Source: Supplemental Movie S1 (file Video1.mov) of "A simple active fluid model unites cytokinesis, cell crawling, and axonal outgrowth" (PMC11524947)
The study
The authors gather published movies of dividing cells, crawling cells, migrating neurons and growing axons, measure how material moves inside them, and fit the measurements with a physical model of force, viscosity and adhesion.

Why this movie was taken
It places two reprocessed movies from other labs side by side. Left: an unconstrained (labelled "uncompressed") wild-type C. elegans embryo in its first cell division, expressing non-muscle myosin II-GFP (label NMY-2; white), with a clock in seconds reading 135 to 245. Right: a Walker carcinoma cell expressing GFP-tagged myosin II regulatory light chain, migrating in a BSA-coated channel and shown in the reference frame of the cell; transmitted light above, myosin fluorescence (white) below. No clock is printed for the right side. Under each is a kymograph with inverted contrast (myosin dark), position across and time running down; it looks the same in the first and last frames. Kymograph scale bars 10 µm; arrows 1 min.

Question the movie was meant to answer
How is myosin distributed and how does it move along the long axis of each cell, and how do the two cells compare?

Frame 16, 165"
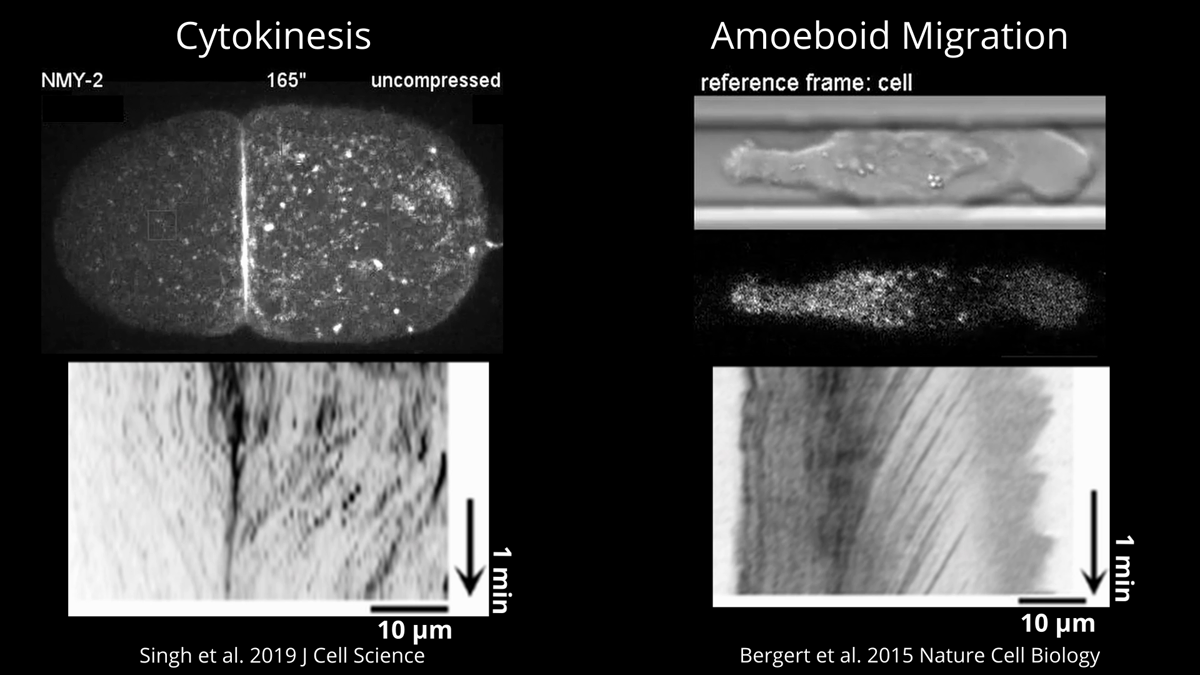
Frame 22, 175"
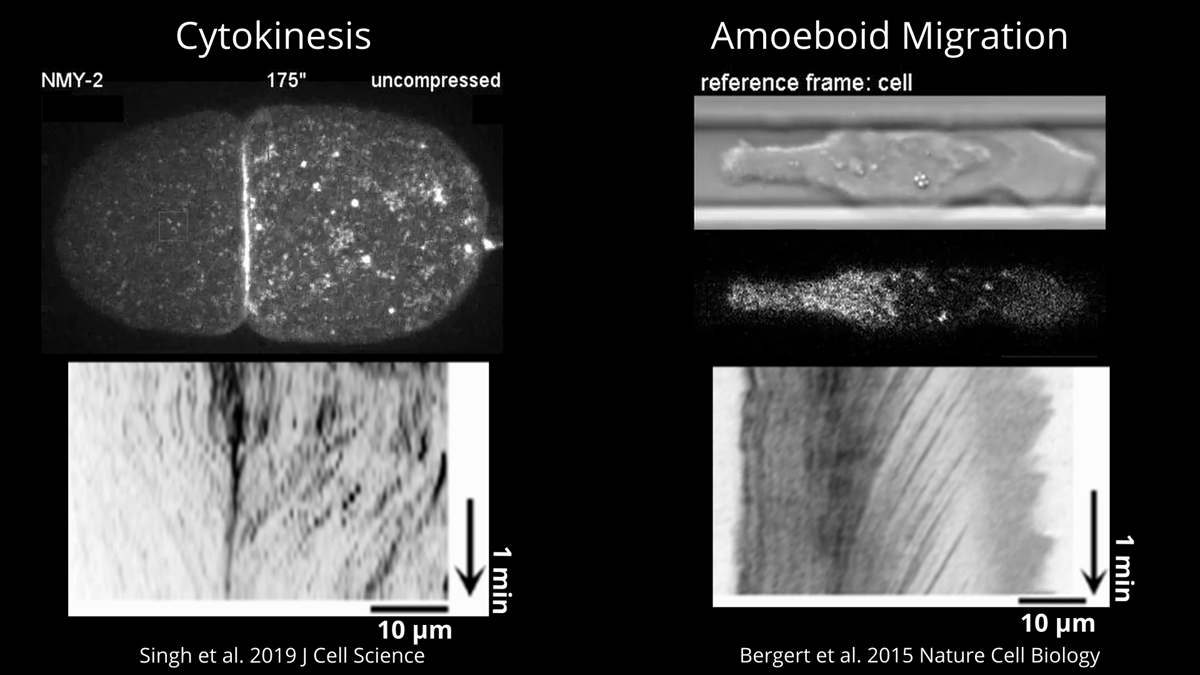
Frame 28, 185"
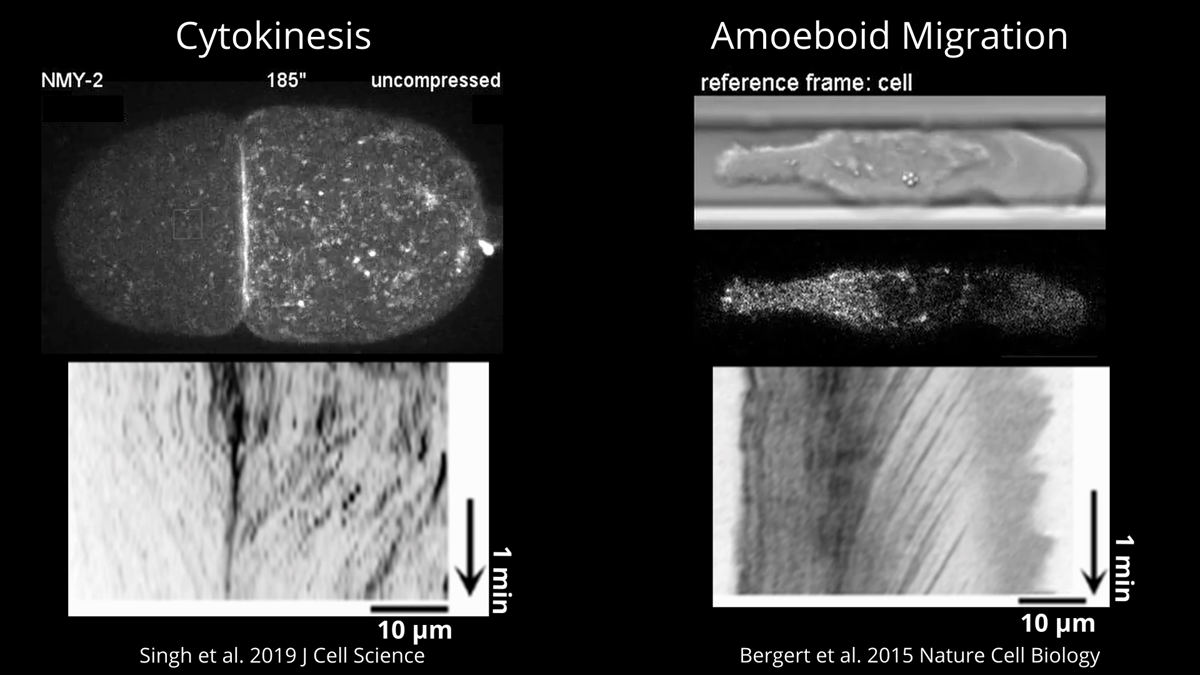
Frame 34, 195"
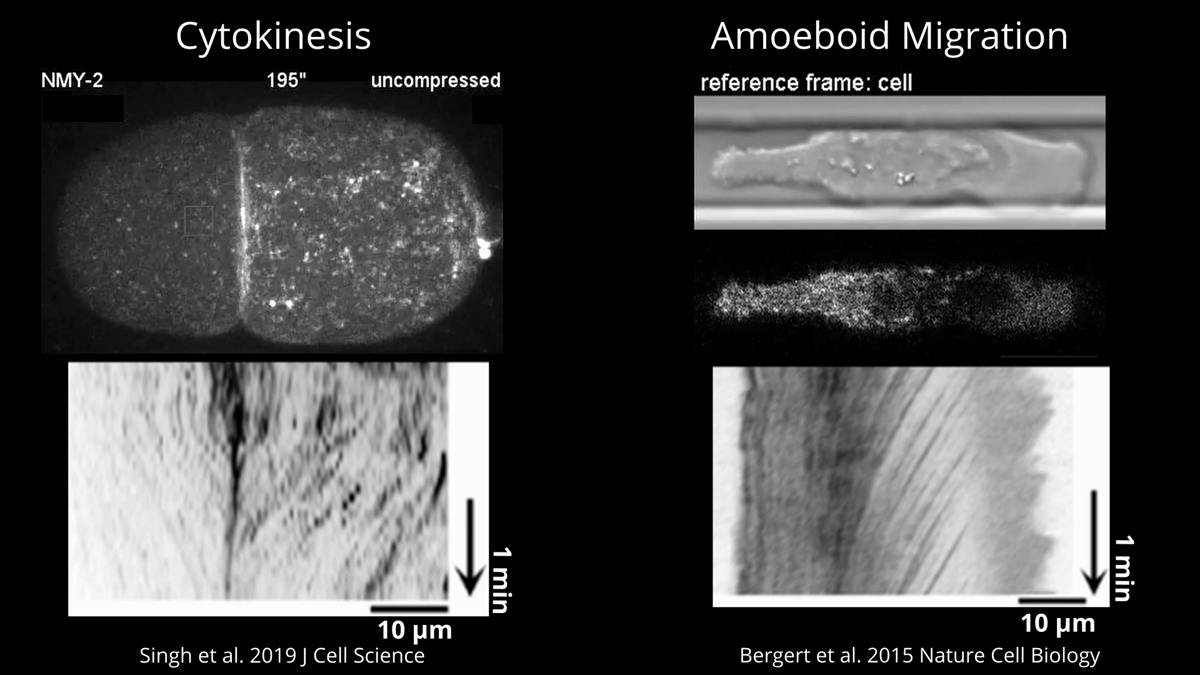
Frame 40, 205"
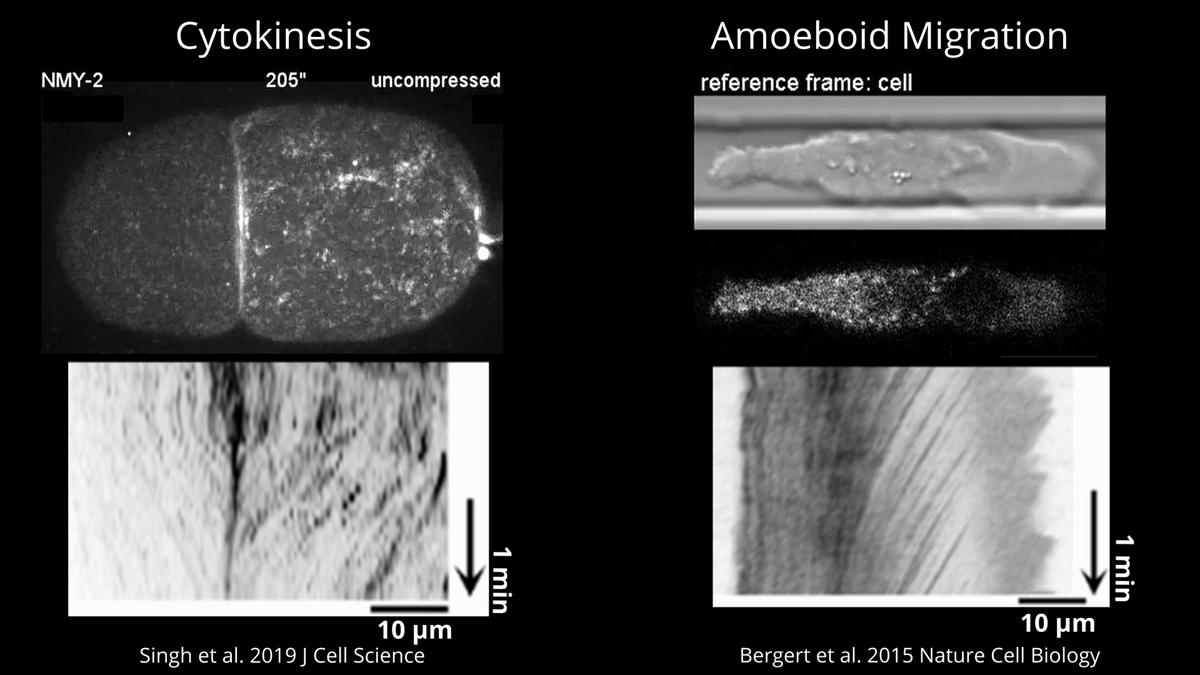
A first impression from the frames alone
Marginal cortex stands still on the channel while the interior advances past it. Marginal foci move rearward in the cell frame in step with wall marks, while granules lag and so advance about 10 µm along the channel. Classic low-adhesion models need friction from cortex slipping rearward on the wall. Here slip is near zero, so the channel may act almost as a no-slip track, with the cell rolling its cytoplasm through a stationary cortical sleeve. Shear between sleeve and interior should then dissipate much of the work (inference).

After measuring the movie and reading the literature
Crawling cell's front edge grips, rear edge moves
In one cancer cell crawling through a narrow channel, most myosin spots along the front half of its edge stay nearly fixed to the wall while the cell's contents move forward past them, but spots along the edge further back move forward with the cell, so the edge is not a stationary sleeve along its whole length.

A cell that squeezes along a channel without sticky adhesions must still push on the wall. The first reader proposed that this Walker cell hardly slips: its edge stands still and its contents roll forward through a fixed sleeve. The limits come first. There is one cell, one coating, no force or viscosity measurement and no map of wall contact, so only the motion can be judged, not its cause or its cost.

The main movie is in the frame of the cell. Video 2 shows the cell of the same source movie in the frame of the channel, with a clock, so I measured there. A mark on the bottom wall stays within a pixel. Against it, 17 of 21 front marginal tracks move at less than 11% of cell speed; the other four drift forward. The median between 60% and 90% of the way to the front is 0.003 px/s while the cell advances at 0.87 px/s. At 55-80% of the length, interior texture moves at 0.72-0.81 px/s. The bright granule cluster covers 13-17 µm in 160 s and outruns nearby marginal foci in 61 of 62 windows, although by the end, further back in the cell, the difference has gone. So in the front half, edge and contents do move differently, as the reader saw.

The sleeve does not reach the rear. Marginal velocity climbs backwards to 10%, 27% and 50% of cell speed, and single foci stand still and are then swept forward. The same tracker sees that motion, so the stillness in front is not blindness. The tail is narrower than the channel, so part of the rear may move freely rather than slide. In the main movie, one of two foci kept its distance to a wall mark.

The axial pattern is the source paper's own result: -0.4 µm/min in front, 7.9 µm/min for the cell body, the profile in Fig. 6B, and an explanation by grip in front and a weakly attached rear. A review of the original model names the large-friction limit, with negligible flow in the laboratory frame. Near-zero slip therefore does not contradict friction models: small slip times large friction still gives thrust (inference).

What remains is the difference between edge and interior at one position, which the passages read do not report. It is seen in one cell. A plug of nucleus and organelles over a thin shear layer would look the same, and whether this shear costs much work is untested. The scale is uncertain by about a quarter, and Bergert 2015 could not be opened. I score it low.

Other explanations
1. Stationary sleeve over the whole length, contents rolling through it (the reader's version). For: front foci, 17 of 21. Against: marginal foci behind 0.5 move forward. 5%.
2. Stabilisation artefact. For: only the bottom wall gave a usable control. Against: wall mark static while tail and granules move. Below 3%.
3. Foci are material left on the wall outside the cell. For: they stand still. Against: they later accelerate forward with the rear. Below 5%.
4. Nucleus and organelles move as a plug with a thin, unresolved shear layer. For: interior speed is nearly flat along the cell and near cell speed. Against a pure plug: the granule cluster lags (0.28-0.67 px/s) and rows nearer the edge are slower (0.84, 0.76, 0.65 px/s), though that gradient may come from averaging over structures. About 50%; compatible with the best explanation.
5. The forward motion behind 0.5 reflects an edge that has left the wall rather than one sliding on it. For: the tail is detached and bottom-wall contact begins, by eye, about a third of the way along the cell. Against: positions 0.4-0.5 appear in contact and still move at 27%. Not mapped; about 30% that it contributes.
6. Shear between sleeve and interior dissipates much of the work. Untestable here; axial contraction of the cortex is an equally good sink.

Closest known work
Nearest opened: PMC11524947 (the source, same cell). Same: almost stationary front, fast rear, axial velocity profile. Left over: only the comparison of marginal cortex with granules and interior texture at one position.
PMC9614430 (review, opened at passages): describes the Bergert model, with friction on (v+U), and its large-friction limit of negligible actin flow in the lab frame, moving by front expansion and rear contraction. Same regime in front; friction there is uniform, and interior shear is not in the quoted balance.
PMC12019219 (opened at passages): Walker cells in agarose channels with rearward myosin flow; different channels.
PMC4328143 (opened at passages): stable-bleb cells, cortical flows in the lab frame with zero and anterograde regions; different cell and confinement.
PMC6485532 (Bergert 2015, the original data): tried, not in the open collection; it may already contain the remaining comparison.

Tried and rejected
Whole-length stationary sleeve: rejected by marginal velocities behind 0.5. True slip of one sign in front: rejected, since upper and lower edges differ in sign and 9 of 21 tracks drift rearward, 12 forward. Top-wall correlation as a second control: unstable, not used. Automatic peak search for the main-movie wall mark locked onto the panel edge; replaced by hand-seeded ridge following, on which I rest little. Central myosin foci as interior markers: rejected, they also stand still at 0.6-0.8 (-0.007 px/s) and are probably cortex above or below (inference). My first draft said that the upper focus of a check fell behind the wall mark; it moved forward relative to it.

